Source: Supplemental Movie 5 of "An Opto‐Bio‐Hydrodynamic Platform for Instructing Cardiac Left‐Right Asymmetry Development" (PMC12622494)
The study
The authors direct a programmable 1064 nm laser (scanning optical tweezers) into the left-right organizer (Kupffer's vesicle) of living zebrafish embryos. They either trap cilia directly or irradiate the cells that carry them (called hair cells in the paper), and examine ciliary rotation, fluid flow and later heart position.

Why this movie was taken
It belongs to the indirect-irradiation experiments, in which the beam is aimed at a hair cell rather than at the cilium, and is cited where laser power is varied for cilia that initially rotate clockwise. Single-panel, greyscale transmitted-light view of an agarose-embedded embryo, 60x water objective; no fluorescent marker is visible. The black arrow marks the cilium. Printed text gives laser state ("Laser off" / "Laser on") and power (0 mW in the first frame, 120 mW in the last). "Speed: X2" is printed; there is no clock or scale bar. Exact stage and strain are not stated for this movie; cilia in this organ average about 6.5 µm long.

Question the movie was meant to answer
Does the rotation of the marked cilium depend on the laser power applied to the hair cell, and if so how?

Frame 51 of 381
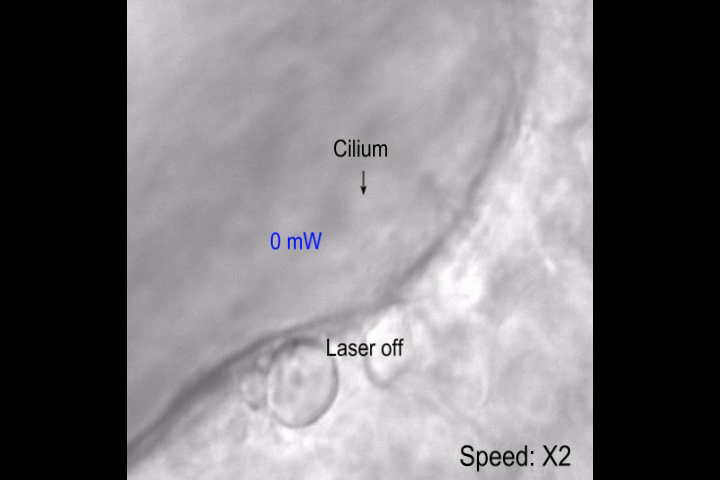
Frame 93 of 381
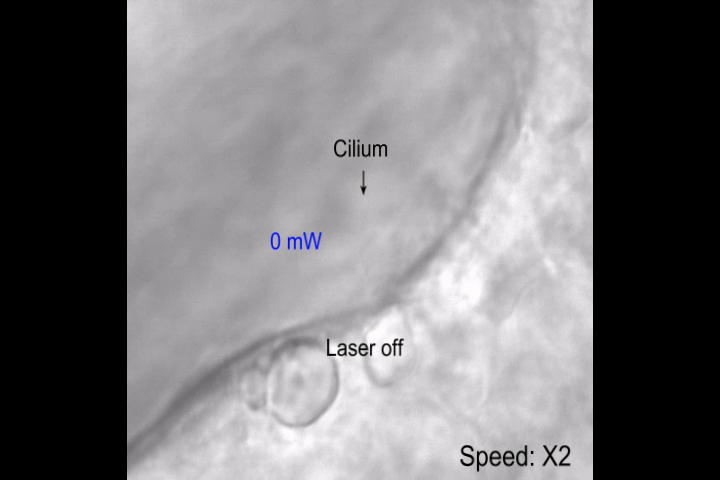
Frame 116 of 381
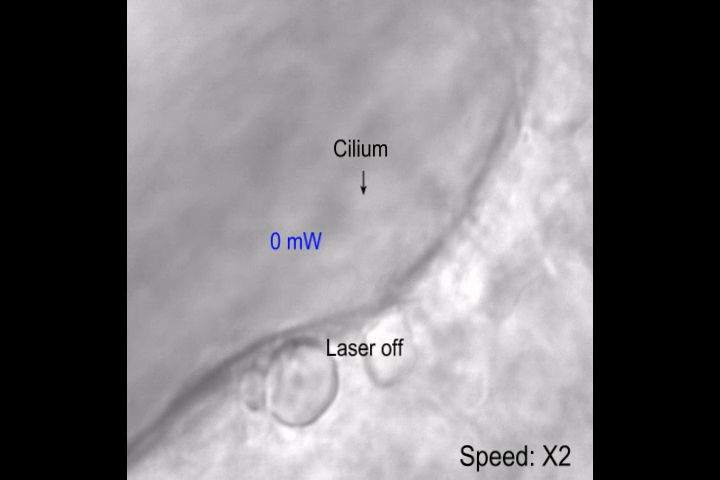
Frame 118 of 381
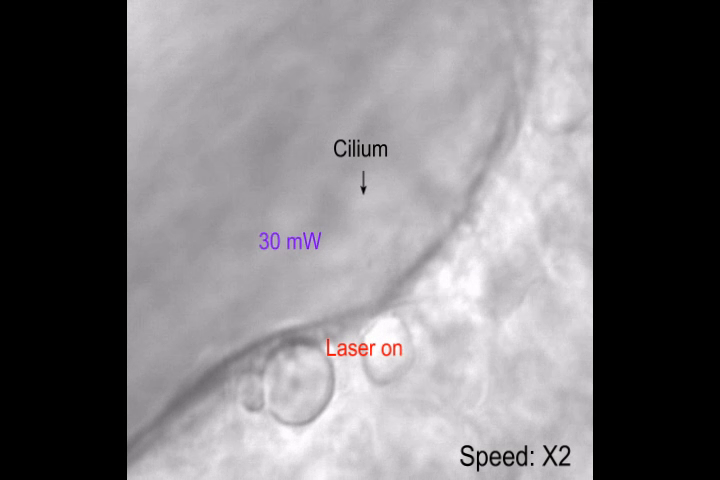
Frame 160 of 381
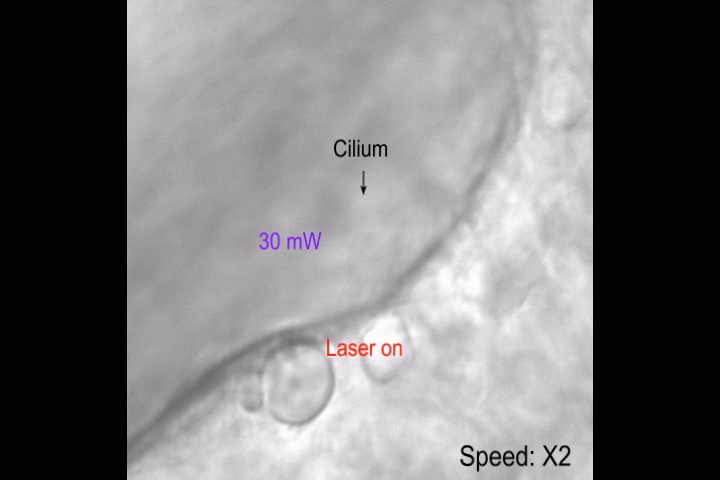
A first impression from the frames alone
The same frames fit a slowing anticlockwise cilium as well as an accelerating clockwise one. Seen: apparent clockwise steps grow from about 0.19 to 0.49 turn per frame. Sampling arithmetic: a clockwise step of 0.19 looks identical to an anticlockwise step of 0.81, and 0.49 to 0.51. Read that way, the cilium turns anticlockwise and irradiation slows it by over a third. The notes allowed that direction could be misread, but the sign of the laser effect itself could also flip. Established: these cilia usually turn tens of times per second, so undersampling is a real concern. The tendency of the rate to approach half a turn per frame is exactly where the two readings meet.

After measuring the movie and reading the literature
Cilium movie cannot fix true speed or direction
In this movie of one beating cilium, it moves up to half a turn between pictures, so its true speed and direction cannot be read from the movie alone; indirect clues lean towards the laser speeding it up, not slowing it as proposed.

The decisive test could not be run: no recording of this cilium at a known or second frame rate is available. What follows ranks readings and proves none.

Cilia of the zebrafish left-right organizer whirl fast, and a camera taking too few pictures per turn cannot say how fast or which way. The first reader suspected that here, and for this one cilium the pixels bear out the premise. It sweeps an ellipse. Its apparent rate is 0.185 turn per frame without laser and 0.482 at 120 mW, well above a control patch, with screen-clockwise winding in five of five power stretches. The rise is uneven: 30 and 60 mW give equal peaks, halves of stretches sometimes fall, and one half at 120 mW lies across the half-turn limit. By arithmetic the same phases fit an anticlockwise cilium slowing by 36%.

I put that slowing at about 18%. Two indirect clues oppose it. The compact dark tip lengthens with power, 8.6 to 11.0 px in 62 frames, where slowing predicts less motion blur. But its aspect ratio shows no significant trend, width rises at one threshold, and granule sharpness shifts, so focus or tilt may be responsible. The other clue is the source's plot of faster fluid flow with power, from other recordings.

The first reader omitted a third branch: clockwise with hidden whole turns. The paper gives 2-22 rev/s, mean 12, while wild-type cilia filmed at 500 fps average 33.9 Hz. If the movie plays at 25 fps, which is inferred, this cilium might go from 27 to 31 rev/s. Tip lengthening seems steep for so small a change, so the choice between this and the authors' reading stays open.

Two companion movies, one cilium each, carry the same ambiguity without nearing the half-turn limit. S4 goes from 0.076 one way to 0.10 the other; S3 from 0.11 to 0.25, with weak sign ratios. One hidden turn would make S4 an apparent reversal without a real one. That is a hypothesis at about 30%: S4 windows step from 0.044 to 0.047 in the opposite sense without resolving zero.

Figure 3, which shows this experiment, and Figures 1 and 4 were viewed, and the supplement's text was read, not its plots. Nothing read there raises aliasing, and no ciliary frame rate is given. The nearest paper opened (PMC9178357) already shows undersampling spoils beat frequency; what remains new is only its application to direction and effect sign here. Mechanism is untested. The movie alone cannot set sense or speed; the proposed sign flip is the less likely branch.

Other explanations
1) First reader's: anticlockwise, slowed 36%. FOR: identical sampled phases; never excluded by direct test. AGAINST: predicts blur falling to 0.64x while the tip lengthened (confounded); flow in the paper rises with power (other recordings). About 18%.
2) Clockwise, no hidden turns, 0.185 to 0.482. FOR: the paper's reading; tip lengthening. AGAINST: the movie ratio is 2.6, Fig 3c only about 9.8 to 12.5-13 rev/s near 120 mW (cilium may differ); if playback is 25 fps and x2 is literal, 2.3 to 6.0 rev/s is far below published rates. About 35%.
3) Clockwise with hidden turns, e.g. 14.8 to 18.5 or 27.3 to 31.0 rev/s at an inferred 12.5 effective fps. FOR: nearer published rates. AGAINST: tip lengthening is steep for speed ratios 1.25 or 1.14. About 43%.
4) Anticlockwise with further hidden turns, or noise, drift or codec pattern. The last three are disfavoured by control patch and winding. About 4% together.
5) Tip enlargement is focus or tilt, not blur: plausible; aspect ratio unchanged, granule sharpness shifts. It would remove one support for acceleration without favouring slowing.

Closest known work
Nearest: PMC9178357 (opened, passages): down-sampled cilia movies give wrong beat frequency; sample 3-4 times faster than the beat. Same: undersampling. Left as new: applying this to rotation sense and the sign of a laser effect in this one movie; the principle itself is not new.
PMC5383854 (opened, passages): wild-type KV cilia 33.9 +/- 3.48 Hz, 500 fps, 26 C; no laser.
PMC6008050 (opened, passages): KV cilia filmed at 1000 fps; no laser.
PMC4980428 (opened, passages): KV cilia taken as about 30 Hz, clockwise tip-to-base; model, no laser.
PMC12622494 (source; opened): acceleration reading only.
One targeted search found no paper on aliased reversal in these cilia, a weak negative.

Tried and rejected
Noise or codec origin of the rate (control patch; codec cycle of 12 frames in a check is 0.083 turn/frame). Duplicate-frame search for the original rate: none in data frames. Deciding direction by eye from strips: at 120 mW positions nearly alternate. S1 as low-speed control: no clean peak. Fixing the branch with Fig 3c: different power steps, cilium may differ. Tip blur as a decisive test: downgraded, since aspect ratio did not change; no positive control at known speed was available. Measurements that went against acceleration or against clean data: equal 30 and 60 mW peaks, falling half-stretches, sign flip in one 120 mW half; weak S3 sign ratios 1.7-5.5.

